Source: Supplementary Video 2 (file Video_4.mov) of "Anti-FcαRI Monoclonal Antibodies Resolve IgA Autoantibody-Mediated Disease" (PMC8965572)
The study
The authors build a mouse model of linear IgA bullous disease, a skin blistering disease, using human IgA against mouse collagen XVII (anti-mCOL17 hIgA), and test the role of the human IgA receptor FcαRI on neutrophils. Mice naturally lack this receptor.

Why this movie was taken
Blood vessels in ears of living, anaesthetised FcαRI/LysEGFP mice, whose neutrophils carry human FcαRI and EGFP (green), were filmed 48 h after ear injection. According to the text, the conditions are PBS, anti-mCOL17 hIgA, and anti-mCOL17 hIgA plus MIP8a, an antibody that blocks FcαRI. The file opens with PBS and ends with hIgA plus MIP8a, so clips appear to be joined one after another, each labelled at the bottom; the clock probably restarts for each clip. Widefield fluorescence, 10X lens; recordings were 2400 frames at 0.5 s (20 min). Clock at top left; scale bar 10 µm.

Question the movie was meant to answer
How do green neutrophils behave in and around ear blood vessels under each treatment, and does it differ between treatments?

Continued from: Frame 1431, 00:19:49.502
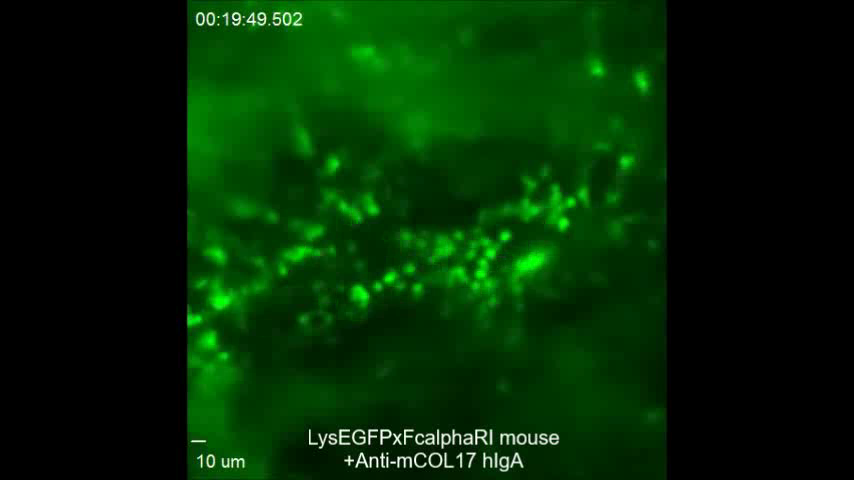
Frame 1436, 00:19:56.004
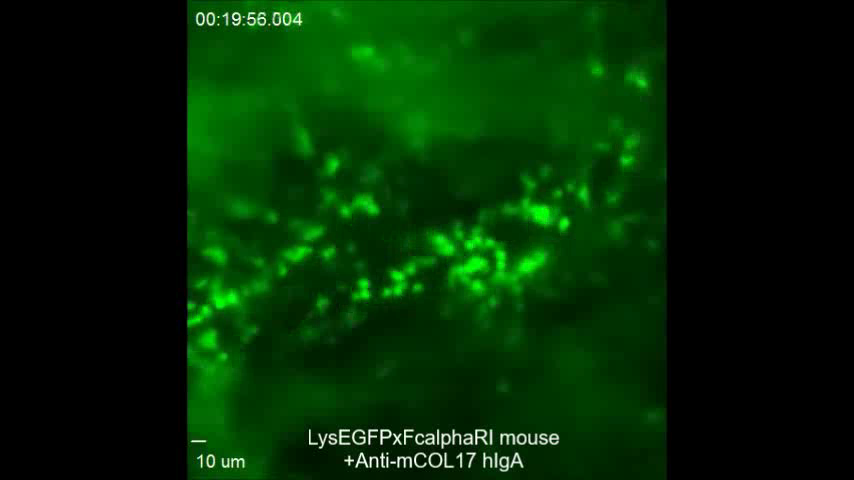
Under anti-COL17 IgA, neutrophils regroup within 6.5 s, so the loosening I described as aggregates dissolving was only one phase of continuing turnover. Beside the remnant held at the bend's outer wall, scattered cells gather into a clump roughly 20 µm across, while others form an arc around it that reaches the remnant. On the opposite wall, separate cells are replaced by a compact clump about 15 µm wide.

Typical neutrophil crawling would cover only 1-2 µm in this time, so the cells forming these clusters probably roll or drift in slow flow and catch on neighbours, perhaps through selectin-PSGL-1 contacts. They are not the whole population: about half of the neutrophils at the bend stay within 2 µm of their place, fewer than earlier in this recording but far more than the control's one in seven. Crawling and looser sliding therefore probably both reshape the groups. The remnant barely moves, so tissue motion does not explain the change; its cells are probably still integrin-held.

The recording ends with the vessel crowded, but without a resolved wall crossing.

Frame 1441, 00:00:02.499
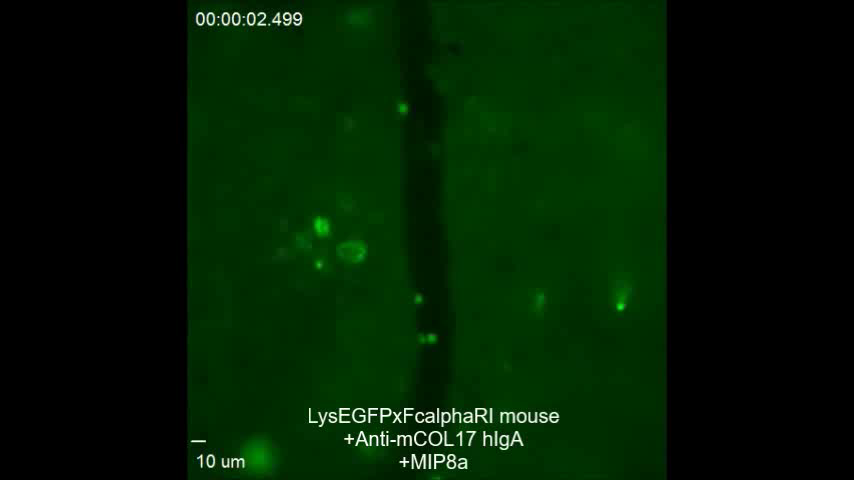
This is another ear, given anti-mCOL17 IgA plus MIP8a, and its vessel holds almost no neutrophils. About four rounded, EGFP-bright cells of neutrophil size lie along one wall or just inside it, two of them side by side, while the rest of the lumen is dark. The dense wall masses of the IgA-only ear are absent. Probably, IgA still sits on collagen XVII, but with FcαRI blocked neutrophils cannot be triggered by it, so the LTB4 and cytokine loop that would recruit more cells and activate endothelium never builds up.

One frame cannot tell rolling from arrest, and this vessel is straighter and narrower (about 25 µm) than the IgA-only one, so part of the difference may reflect vessel choice.

Outside the vessel, a hollow body about 20 µm wide is too large for a neutrophil; one frame cannot say whether it belongs to the tissue or is loose material on the skin. The smaller bright bodies nearby could be neutrophils or resident cells; their movement should help decide.

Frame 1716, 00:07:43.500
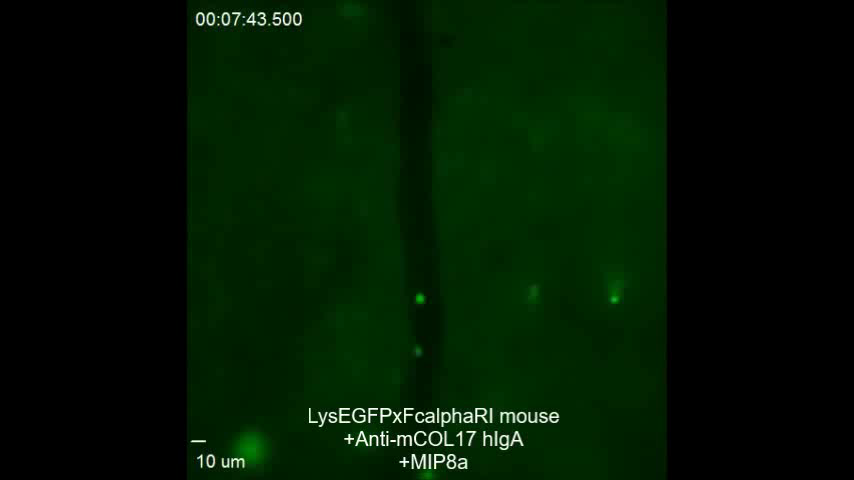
With FcαRI blocked, neutrophils still touch the vessel wall, but only zero to about six are present at a time and none build up. They roll rather than stop: almost none is found within 2 µm of its place 7 s later, and cells that can be followed all travel the same way along the vessel at about 3-9 µm/s. One bright neutrophil covers roughly 145 µm between 5:56 and 6:16, slowing from about 9 to 4-5 µm/s as it nears the stretch of wall where most cells are seen. That stretch probably offers slightly more selectin, which does not need FcαRI.

No single cell or group is held for even half a minute in a way the frames can confirm. This fits loss of the FcαRI-driven amplification loop, not loss of capture itself: selectin tethering persists, while the step to integrin-held arrest is missing.

The hollow body is not part of the tissue: it slides about 30 µm within 7 s while the vessel stays put, and it is gone with its neighbours by about 0:20, as loose surface material would be. The two bodies across the vessel move only with the tissue, arguing against crawling neutrophils.

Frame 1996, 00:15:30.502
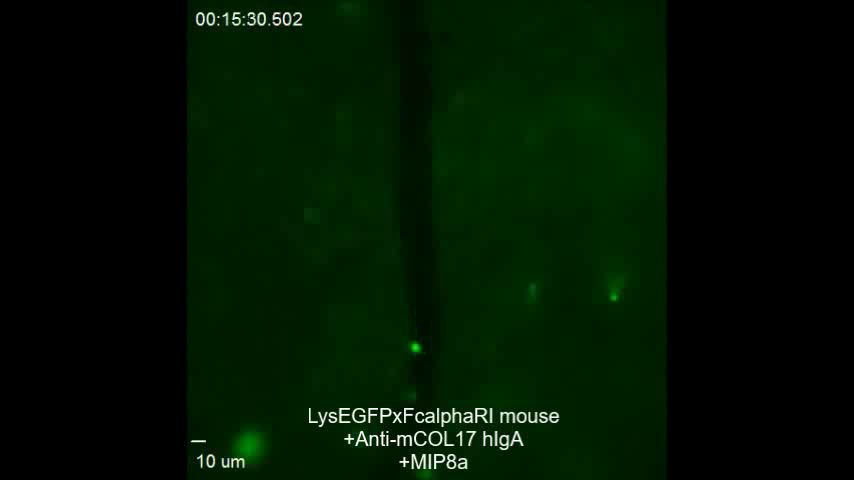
With FcαRI blocked, the vessel wall catches only an occasional neutrophil and loses it within seconds. The two cells at 7:43 roll on, and the one near the same place at 8:56 is a later arrival, because several others pass in between; this is successive rolling, not crawling or a held cell.

Traffic also thins. On average about two neutrophils were in view at once in the first five minutes, but fewer than one is between 10 and 15 min, when roughly half of the moments contain none. Single cells still appear, for example at 10:17, 11:37, 13:34 and 14:37, and a bright one with a dimmer one at 15:30 sits in the stretch used before, so the endothelium can still capture neutrophils. The dermal bodies stay visible, so focus loss is an unlikely cause, although slow fading may hide the dimmest cells.

Without IgA-FcαRI signalling, captured cells probably release too little LTB4 to recruit others. Traffic looks even sparser than in the control, perhaps because this vessel carries fewer neutrophils or flows faster. No wall crossing is visible.

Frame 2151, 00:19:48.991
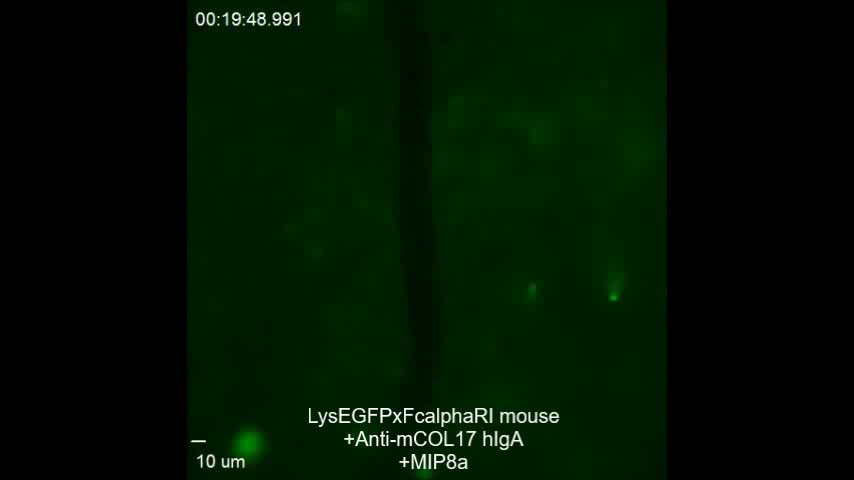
With FcαRI blocked, the vessel wall ends the recording without holding any neutrophils, although single cells keep rolling past almost to the end. Both cells present at 15:30 soon leave, and others follow: one near 16:22, two at 16:42 on opposite walls, two near 17:28, a small group at 18:36, one at 19:36 and two at 19:42. Each has gone or moved on by the next view about 7 s later, and the vessel is empty at 19:48. Selectin capture therefore continues on both walls, but no cell is retained, and most moments in these minutes show an empty lumen.

The dermal bodies stay bright and in place, so focus loss does not explain the emptiness, though fading may hide dim cells; these bodies are probably resident cells or autofluorescent structures rather than migrating neutrophils.

Compared with the crowded IgA-only vessel, where more than half of the neutrophils kept their places over 7 s, this supports FcαRI driving sustained adhesion, probably through LTB4 and cytokine amplification. These signals are not imaged, though, and one differently shaped vessel per treatment is limited evidence.

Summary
Ear-skin vessels carry EGFP-labelled neutrophils, which probably slow on endothelial selectins and stay only if further activation engages integrins. In the PBS ear (00:00-19:56), neutrophils roll at about 1-2 µm/s along a side branch and commonly near 4 µm/s in the vessel it feeds; about one in seven keeps its place over 7 s, and an occasional cell arrests or crawls for up to two minutes (about 6:30-8:35). In the anti-mCOL17 IgA ear, neutrophils crowd a curving vessel from 0:01, and about 60% keep within 2 µm of their place over 7 s: most are arrested or crawling. A layer at the outer wall of the bend holds for minutes, while looser cells build mounds and bridges (4:15-5:08, 9:02) that later separate. The layer shrinks by 19:49, but the vessel stays crowded. With FcαRI blocked, zero to about six neutrophils are seen at once, rolling at about 3-9 µm/s with almost none staying; they grow rarer but still arrive until 19:42. Probably, IgA triggers neutrophils through FcαRI, and their LTB4 and cytokines recruit more cells and activate endothelium; the movie images none of these signals.

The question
Behaviour differs strongly between treatments. PBS neutrophils roll slowly and pause without accumulating (0:00 and 19:56). With anti-mCOL17 IgA they mass along the walls, with prolonged but reversible adhesion, crawling and regrouping (9:02 and 19:49). With IgA plus MIP8a they roll past singly, and the vessel ends empty (19:48). The movie clearly shows this contrast in these three recordings, but only partly answers the treatment question. It shows one vessel per treatment, and the IgA vessel is wider and curved. Extravasation remains unresolved: one cell bulges from the outer face of the bend (from about 3:20), detaches (5:08-6:28) and moves off until about 11:02, through the wall or along a small branch. Recruitment during the preceding 48 h was not filmed.

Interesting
1. Neutrophil clusters form and break up under IgA although most cells barely move (10:42-11:02; 19:49-19:56). Crawling cells may draw together, and a looser minority may catch on attached ones through PSGL-1 and selectins. The turnover is clear, the mechanism a guess. Tracking at the full 0.5 s rate, with PSGL-1, L-selectin, integrin or LTB4-receptor blockade, would test it.

2. Neutrophils hold longest at the outer wall of the bend, where the one possible exit also occurs. Local flow, endothelial activation or a nearby IgA deposit could favour this site. I am fairly confident of the pattern in this vessel, not of its generality. Flow tracers and ICAM-1, P-selectin and IgA labelling across many bends and straight stretches would help.

3. Neutrophil contacts under MIP8a look sparser and shorter than in PBS. Blockade might reduce baseline interactions or circulating neutrophil numbers, but vessel choice or faster flow could equally explain it, so my confidence is low. In a companion recording from this study, an IgA-treated ear of a LysEGFP mouse without FcαRI still has many EGFP cells in the tissue and, increasingly, along the vessel, though not the masses seen here. Some recruitment may therefore not need FcαRI. Blood counts, flow measurements, an isotype control and MIP8a without IgA would separate these.

